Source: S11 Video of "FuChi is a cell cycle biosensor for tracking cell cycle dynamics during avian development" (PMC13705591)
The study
The authors make a transgenic chicken line (FuChi) carrying a fluorescent cell cycle reporter, H1.0-Fucci(CA)2, check that it works in cultured cells, and use it to look at the cell cycle in embryos and fixed tissues.

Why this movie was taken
It is part of the whole-embryo live imaging of early development. An untreated FuChi embryo, isolated on filter paper, is filmed by light sheet microscopy with the hypoblast side up, which gives a better view of hypoblast cells and of mesendoderm cells emerging from the primitive streak than the epiblast view. Nuclei with only mCherry-hCDT1 (magenta) are in G1; with only mVenus-hGMNN (green), in S; with both (white), in late S, G2 or M. Single panel; this method joins two slightly overlapping scans. Depth of view 60 µm. One frame every 10 min, printed clock 0 to 1460 min, from stage HH3 to HH5. Scale bar 500 µm. The paper does not state the orientation of the embryo in this movie.

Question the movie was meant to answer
What cell cycle phases are cells of the hypoblast and emerging mesendoderm in, and does this differ between places or change with time?

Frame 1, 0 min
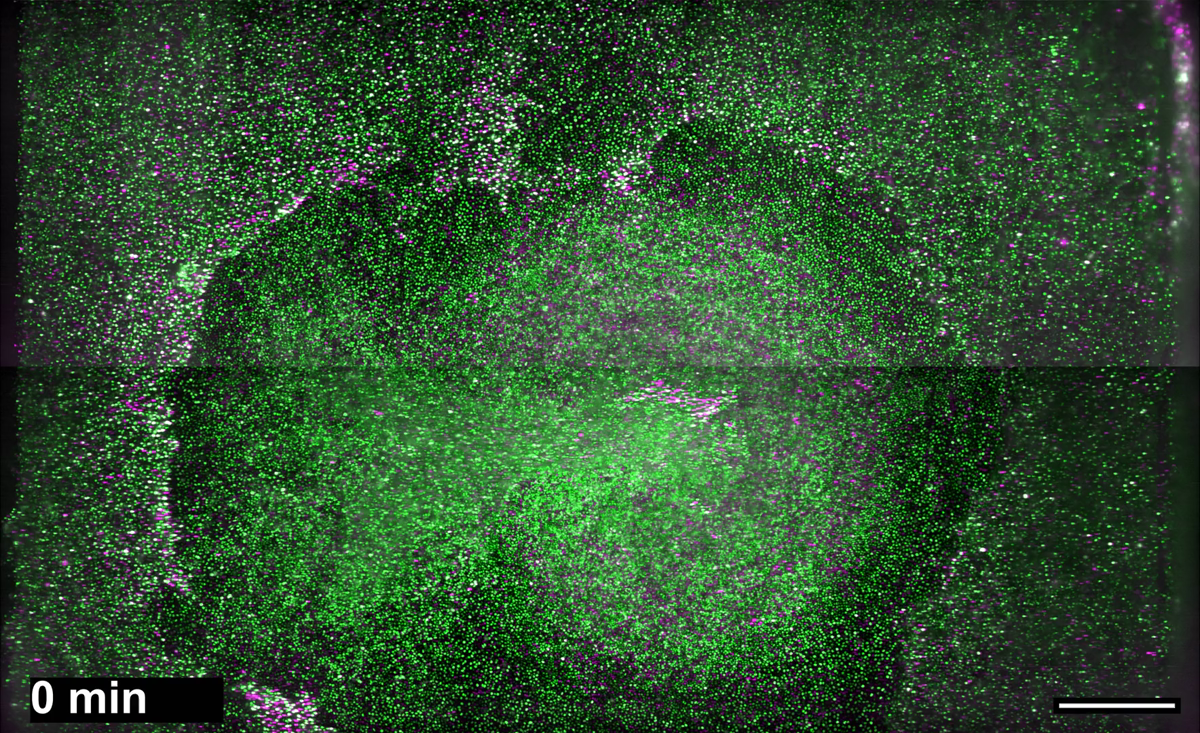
This chick embryo is beginning gastrulation: epiblast cells converge on the primitive streak, ingress, and spread as mesoderm and endoderm, and the endoderm progressively displaces the hypoblast beneath the epiblast. Around this area pellucida lies the yolk-rich area opaca. The reporter follows two degradation systems. APC/C-Cdh1 removes mVenus-hGMNN in G1, and CUL4-Ddb1 removes mCherry-hCDT1 during S, so both tags coexist only from late S to M. The experiment asks whether ventral cells cycle differently by tissue and over time.

At the start, cells across the area pellucida are mostly in S, with mVenus-only nuclei dominating and G1 or double-positive nuclei scattered among them. That mixture fits unsynchronised, proliferating cells with short gaps, although a still frame cannot give phase lengths, and epiblast nuclei may contribute within the 60 µm depth. A dense band of S-rich cells, many with elongated nuclei, is probably the streak and its emerging mesendoderm. Near one end of it, a compact patch of elongated nuclei is instead mCherry-positive, some with mVenus, so these cells are in G1 or late S/G2/M; they could be hypoblast or early endoderm. Similar nuclei cluster along stretches of the area opaca border, suggesting that cell cycle state already differs regionally.

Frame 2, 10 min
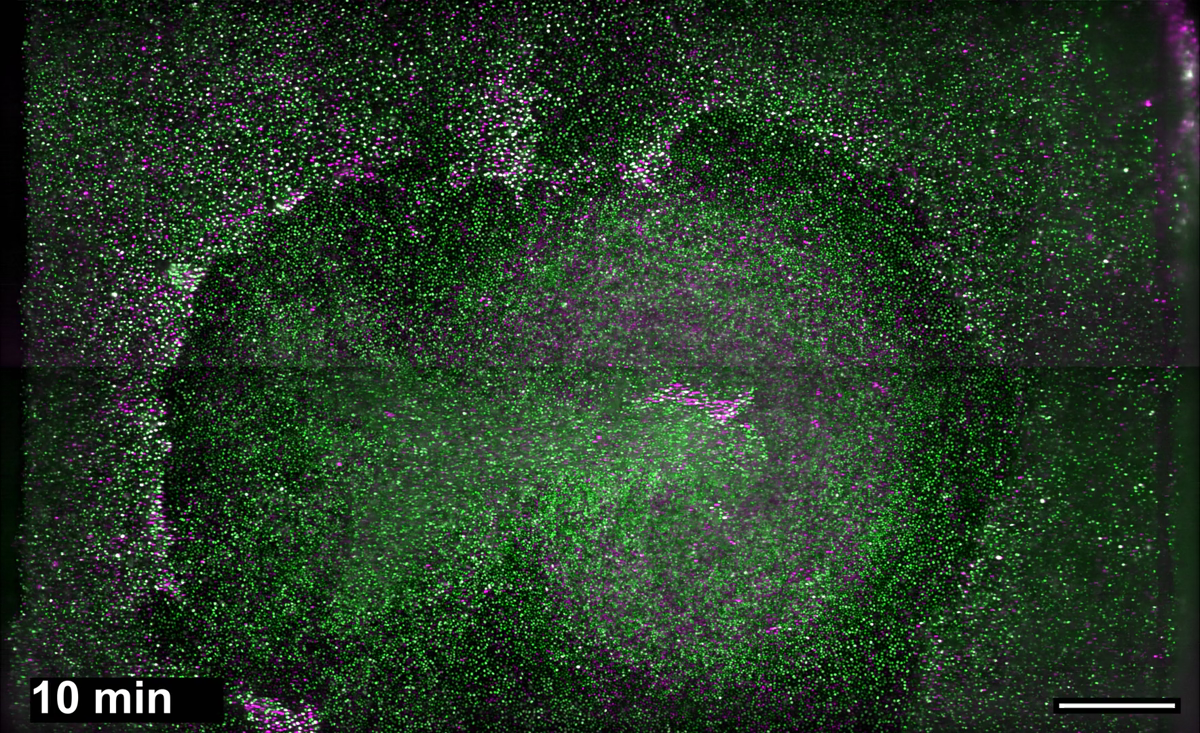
The blastoderm stretches outward over these ten minutes while its cells keep much the same mix of cycle phases. Area pellucida and area opaca cells move together: near the patch-bearing end of the streak, the border, the patch and individual double-positive cells beyond it shift outward by about 75–85 µm, while the opposite border moves about 35 µm the other way. Pull from the blastoderm's spreading edge on the vitelline membrane could stretch the tissue like this, but the speed suggests that settling after mounting contributes.

The compact patch of elongated, mCherry-positive nuclei travels with its surroundings and stays intact, so these cells are probably being carried rather than migrating on their own, and they have not switched together into S. More mCherry-only nuclei stand out among the central cells as mVenus dims there. Simultaneous G1 entry is unlikely to be the cause, because mVenus dims over the whole blastoderm, area opaca included, and mCherry dims somewhat too; settling, early bleaching or a changed depth of view would do this. The regional differences in phase persist.

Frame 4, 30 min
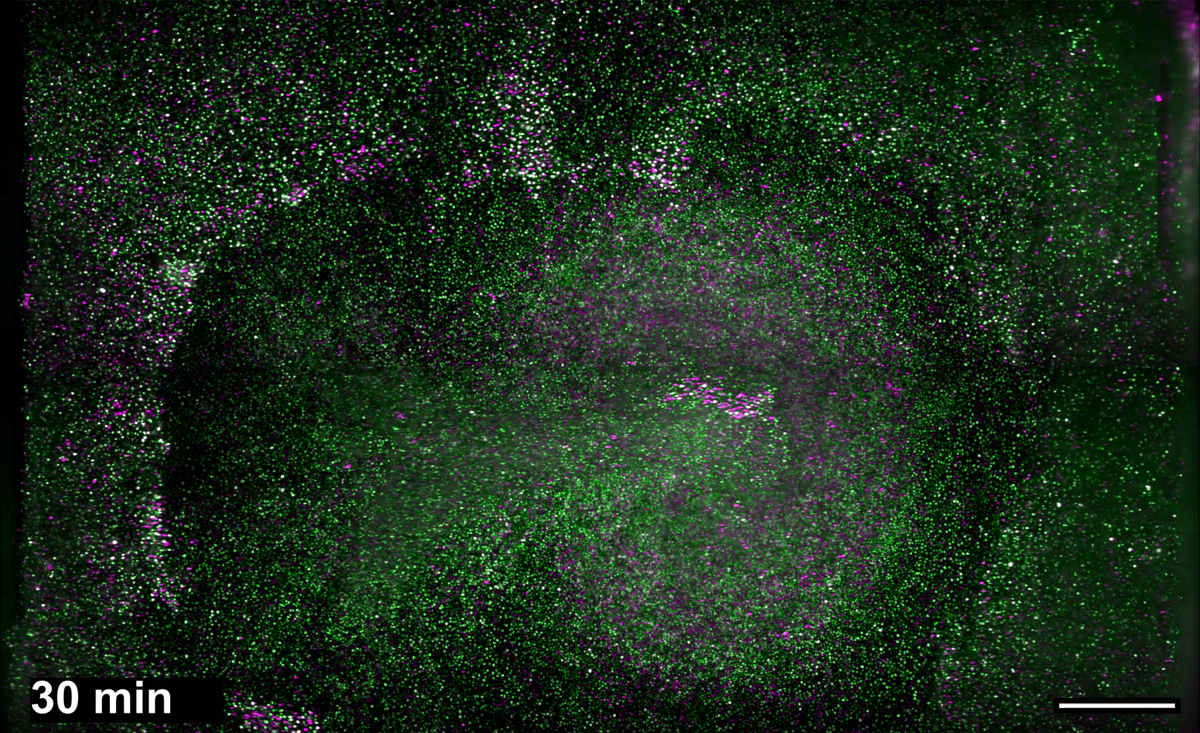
The blastoderm keeps stretching along the streak, but the stretch is dying away, while its cells hold their regional mix of cycle phases. The mCherry-positive patch moves outward by roughly 75 µm in twenty minutes, about 50 µm in the first ten and 25 µm in the second, and double-positive clusters along the nearby lateral border move in the same direction by slightly less. The opposite border moves about 20 µm the other way, so the tissue between is extending rather than the whole embryo drifting. This rapid slowing supports the idea that settling after mounting drove much of the first shift; pull from the expanding blastoderm edge probably contributes to what remains.

Cells in the patch remain together and still carry mCherry, with mVenus in some, so they have not entered S as a group. Their nuclei now look more separate and less drawn out, perhaps because the sheet is spreading, though less motion during scanning could also explain it. Both reporters continue to dim across the field, most strongly in area pellucida cells at the less mobile end. Falling mVenus without any matching rise in mCherry argues for changed depth or bleaching rather than S-phase exit.

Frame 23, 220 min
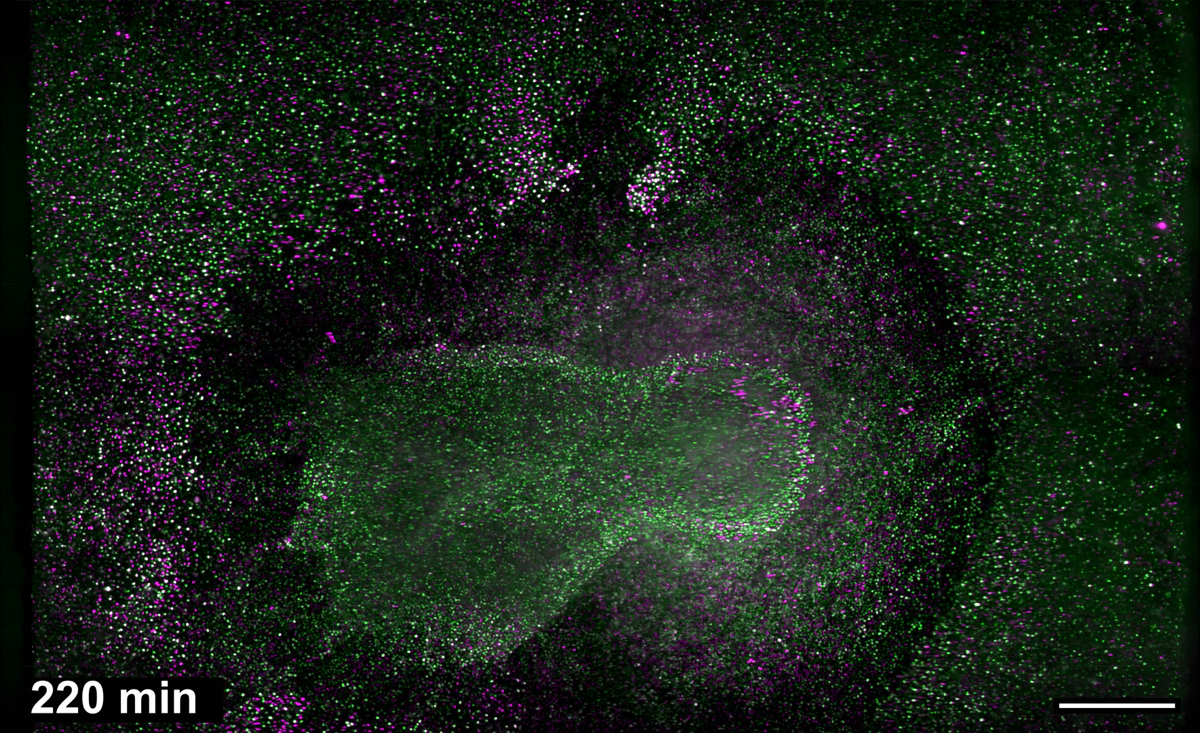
Mesendoderm cells are probably spreading from beneath the streak as a sheet, pushing into or under the hypoblast. The diffuse band I took for the streak gradually becomes a broad, sharply bounded domain, rounded at the patch-bearing end (probably anterior) and flaring at the other, as mesoderm wings would. Its rounded front advances only about 100 µm in 190 min, while its margins sharpen and spread at the flared end. Most of its cells are in S, with double-positive late S/G2/M nuclei concentrated along the margin, whereas the tissue flanking the rounded end holds more G1 cells. Crowding at the margin could reflect compression against the hypoblast; divisions are not resolved.

The mCherry-rich patch splits, then thins and scatters along the advancing margin. This weakens my view of an intact, passively carried group. Fewer such nuclei remain, through S entry, dispersal or loss from view. The early outward stretching has largely stopped, and area opaca clusters near the flared end loosen into a more mCherry-rich mixture.

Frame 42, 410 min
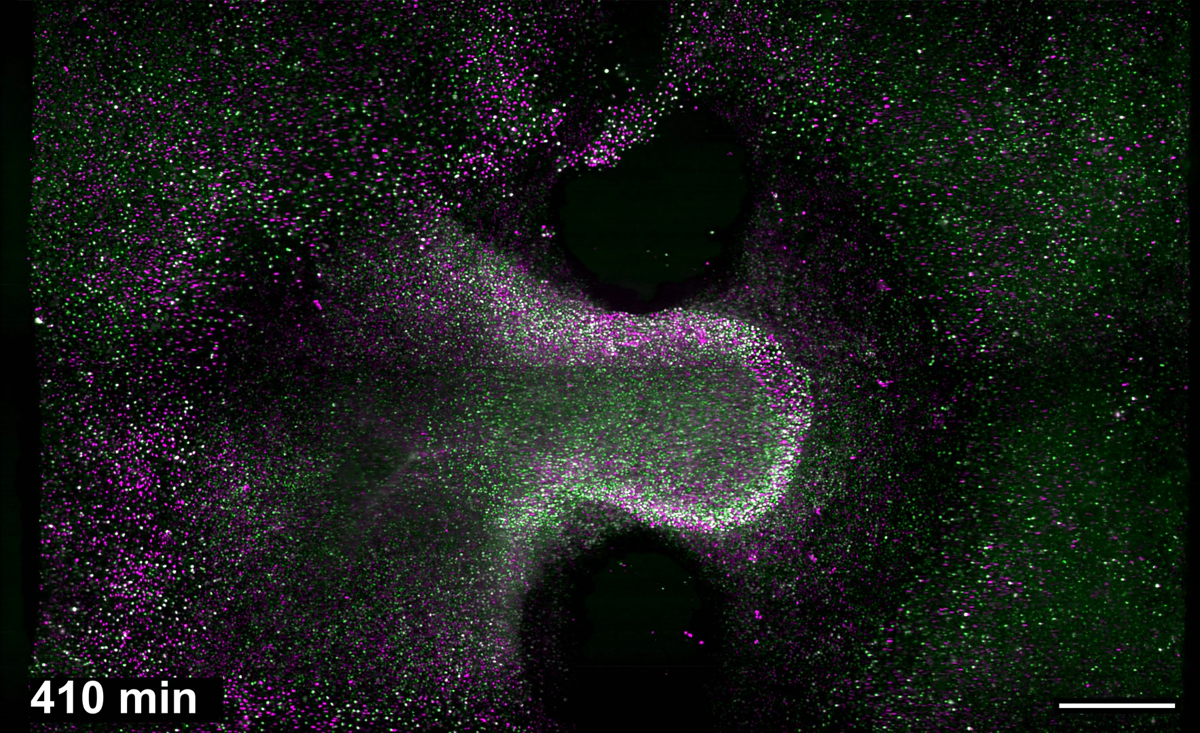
The tissue on both flanks of the rounded domain opens into two dark, smooth-edged gaps, and the domain's flared rear thins away. One gap is clear by about 270 min and grows steadily to roughly 900 µm across; the other opens later and then accelerates, reaching about 600 µm. No nuclear layer remains in them within the imaged depth, so tears under tension seem likelier than normal morphogenesis, though tissue bulging out of range is possible.

From about 290 min the S-rich flared rear loses roughly a third of its mVenus signal without gaining mCherry, while nuclei there slide away from the front at about 2 µm/min. Rearward stretching could thin this sheet or carry S-phase cells out of depth. A faint branching ridge crosses the thinning area.

Between the gaps, cells crowd into a rim that thickens to about 250 µm while the front does not advance. That argues for compaction or rolling of the sheet, probably as tension redistributes, and weakens my picture of a spreading front. Rim cells become largely double-positive (late S/G2/M), with more G1 cells beside one gap, whereas the interior keeps more S cells. Arrested cycling or local crowding could both produce this.

Elongated mCherry-positive cells persist at the front, so this group has not all entered S. Area opaca cells also shift toward G1, unless mVenus is bleaching.

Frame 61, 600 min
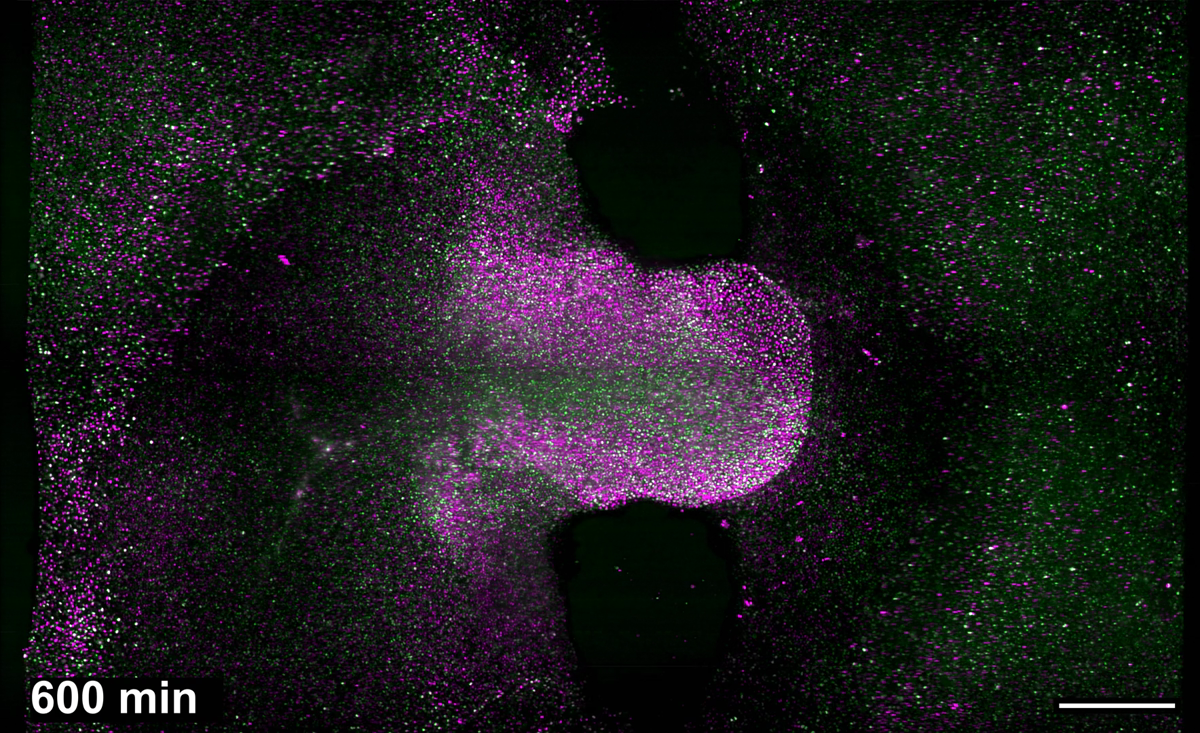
Cells in the rounded domain are shifting from double-positive late S/G2/M to G1, beginning in the rim and working inward. From about 470 min, mCherry-only nuclei accumulate on one flank, then along the other and behind the front. By 600 min they are common through most of the domain, leaving an S-rich strip near the midline, although the scan seam accentuates its edge. Many rim cells have probably divided and entered G1, which weakens my suggestion of arrested cycling. A longer G1 in spreading mesendoderm would also fit, as would G1-rich ventral cells sliding over the interior. Bleaching alone is unlikely, because midline cells keep mVenus.

The narrow rim relaxes into a broad sheet with larger, well-separated nuclei near the front, suggesting unrolling or flattening. The front stays put, while the domain shifts by 100–200 µm toward the larger gap, with a notch forming behind the bulge, and widens only slightly. Both gaps peak within this interval, one near 480 min and the other near 570 min, and have begun to narrow by 600 min, so the tearing has stopped. Yet rear cells are still carried almost 500 µm away from the front and the area opaca border there withdraws by about 260 µm. Stretch along the axis therefore continues while the flanks start to close. The faint ridge at the rear moves with this flow and sharpens into a three-armed line.

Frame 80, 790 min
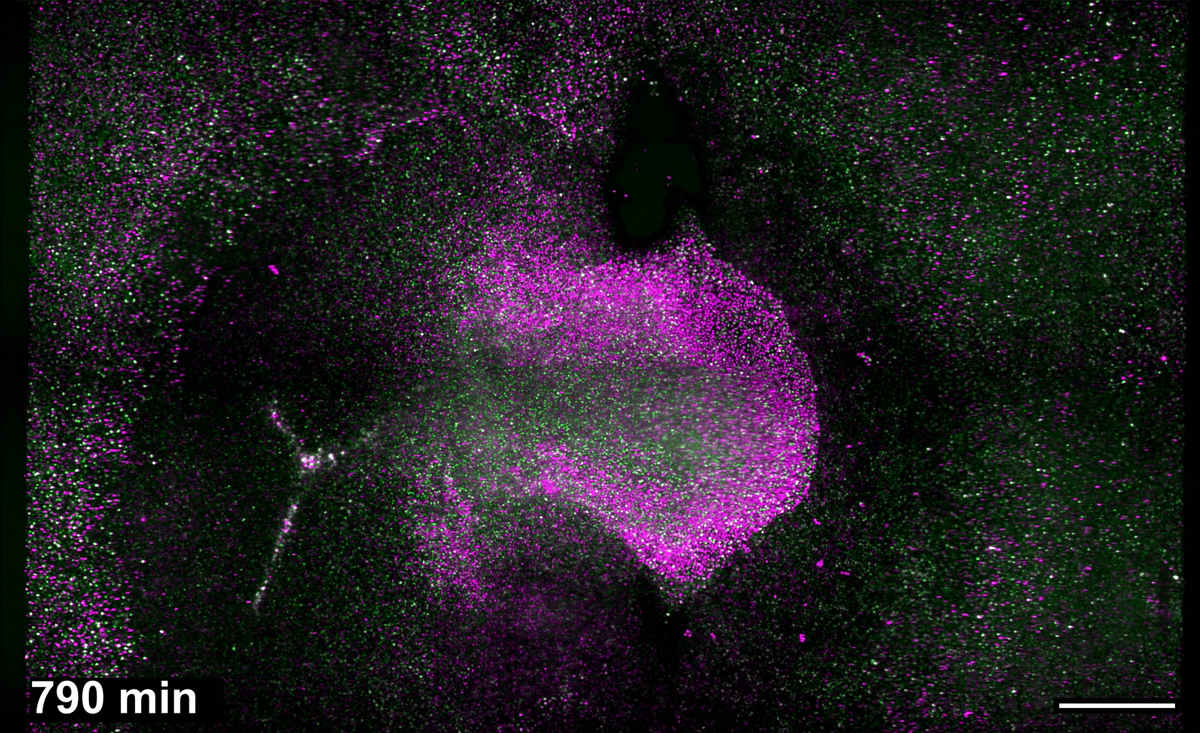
The blastoderm continues closing both gaps, and the rounded domain is spreading sideways into the space. Both gaps narrow steadily from all sides: one is almost closed by about 760 min, while the other shrinks to roughly half its width. This strengthens the tear interpretation and suggests that the tension that opened them has eased; the rearward flow of cells has also nearly stopped. Other embryonic epithelia close holes by crawling and by contracting an actomyosin ring; either could act here.

The domain widens from about 1.1 to 1.5 mm, yet its front moves only about 50 µm. Its margin draws into a point at each gap, so closure probably pulls the sheet, or its cells crowd in behind the edge.

Double-positive cells become fewer along the margin, and mCherry-only nuclei rise from about a third to over half of the cells in the frontmost belt, while the interior keeps more S cells. This regional G1 enrichment now lasts hours, favouring a longer G1 in ventral cells over a brief post-mitotic wave, although single cells are not followed. Near the flared end, mCherry-positive, partly double-positive cells brighten along the three-armed line, perhaps a fold.

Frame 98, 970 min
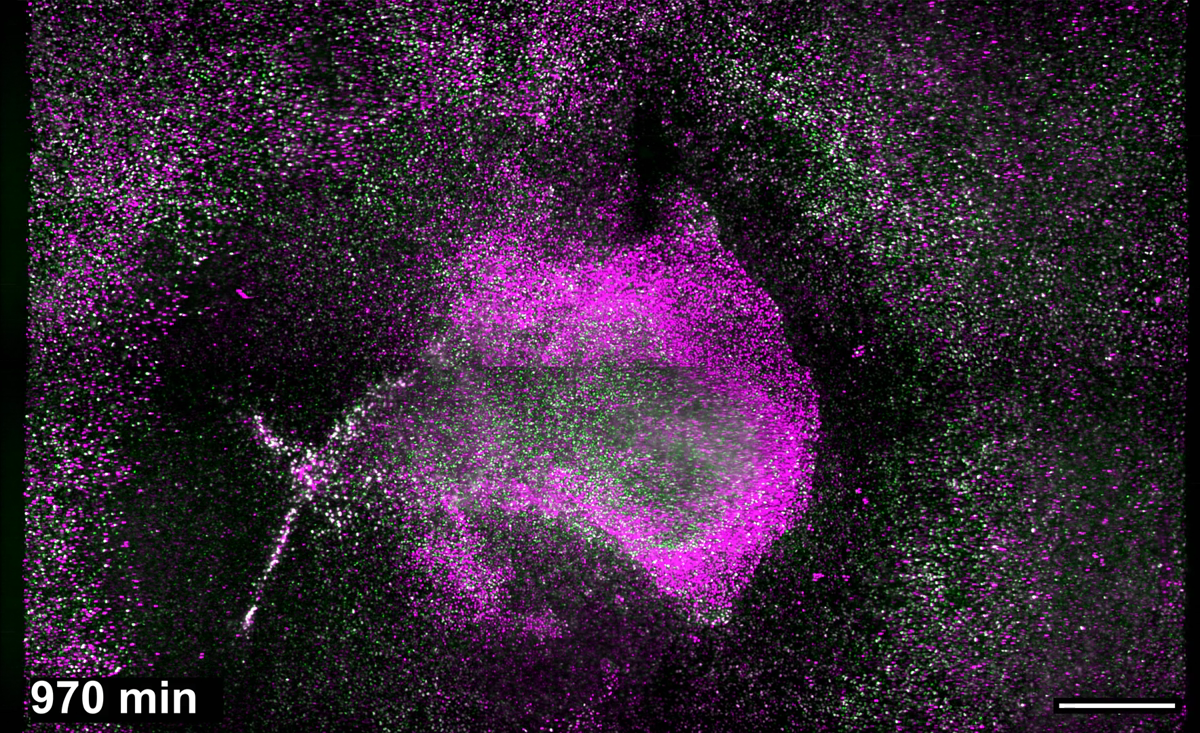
Ventral cells in the domain's margin are settling into a broad G1 territory while closure of the remaining gap nears completion. The gap collapses to a faint dark slit, and the domain's opposite corner moves about 200 µm outward even though the gap there had nearly shut earlier. Closure alone therefore seems insufficient, and spreading by the sheet's own cells probably contributes. The foremost margin still barely advances.

The mCherry-only belt becomes denser and more continuous around the front and flanks, reaching about 80% of cells at the front and strengthening the case for prolonged G1, though local crowding could add to it. S-rich cells persist inside, around a rounded zone behind the front that might mark Hensen's node or out-of-focus epiblast.

Near the flared end, the three-armed line thickens, extends an arm toward the domain and gains scattered double-positive cells around its junction. This weakens a simple fold; local accumulation or outward movement of cells is possible. Beyond the front, a crescent of mostly double-positive late S/G2/M nuclei becomes clearer as its G1 share falls. Definitive endoderm is known to displace hypoblast outward, beyond the embryo proper (PMC2000891), so displaced hypoblast could lie here, although both reporters brighten across the field and depth may have changed.

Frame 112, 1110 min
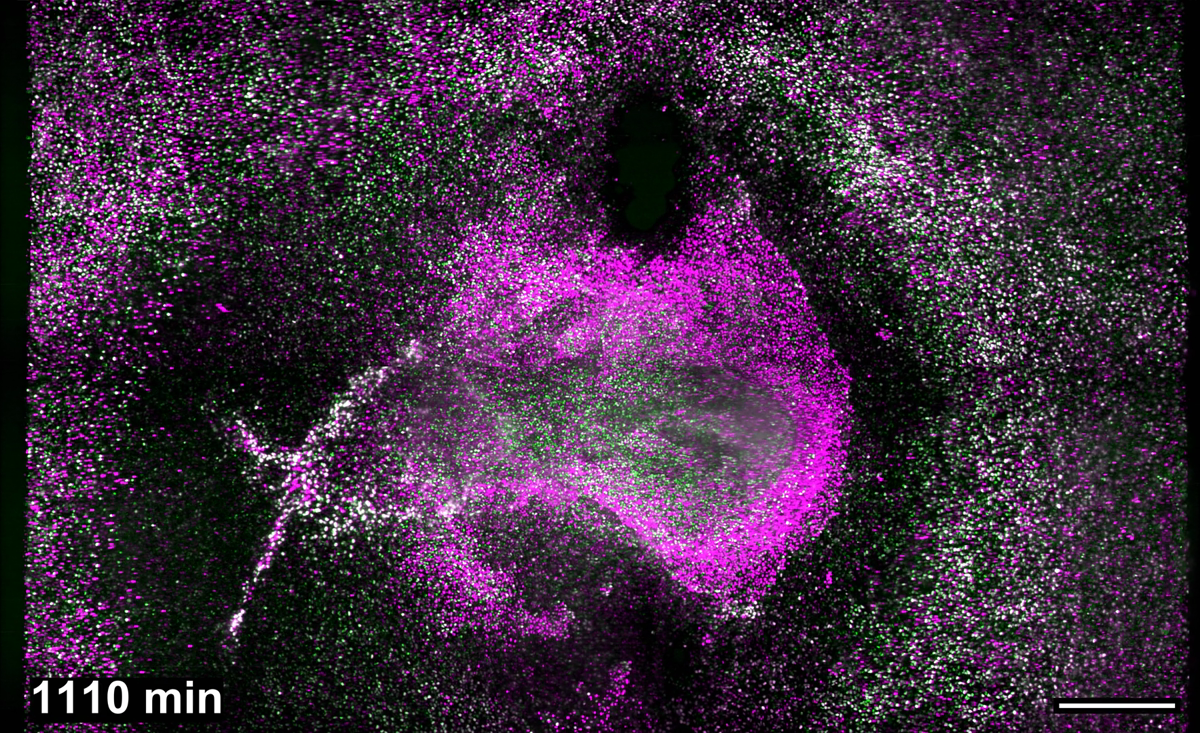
The blastoderm is under tension again: it stretches along the domain's long axis, and the nearly closed gap reopens. It remains a slit until about 1060 min, then rounds within 50 min into a smooth-edged hole roughly 300 by 650 µm with no nuclei. That speed suggests mechanical failure of a weak closure, correcting my view that outward tension had eased for good.

The front advances about 130 µm, but cells beyond it move outward almost as far while the flared end shifts the other way, so stretching explains most of the advance. G1 cells still fill the margin, though they spread apart beside the hole, arguing that crowding alone does not produce this G1 enrichment.

Near the flared end, double-positive late S/G2/M cells thicken the arm toward the domain and form another along its opposite flank. These arms now bracket the domain's rear, perhaps as the gathered edge of a ventral sheet. Oblique ridges sharpen within the S-rich interior, possibly from buckling or emerging axial mesoderm.

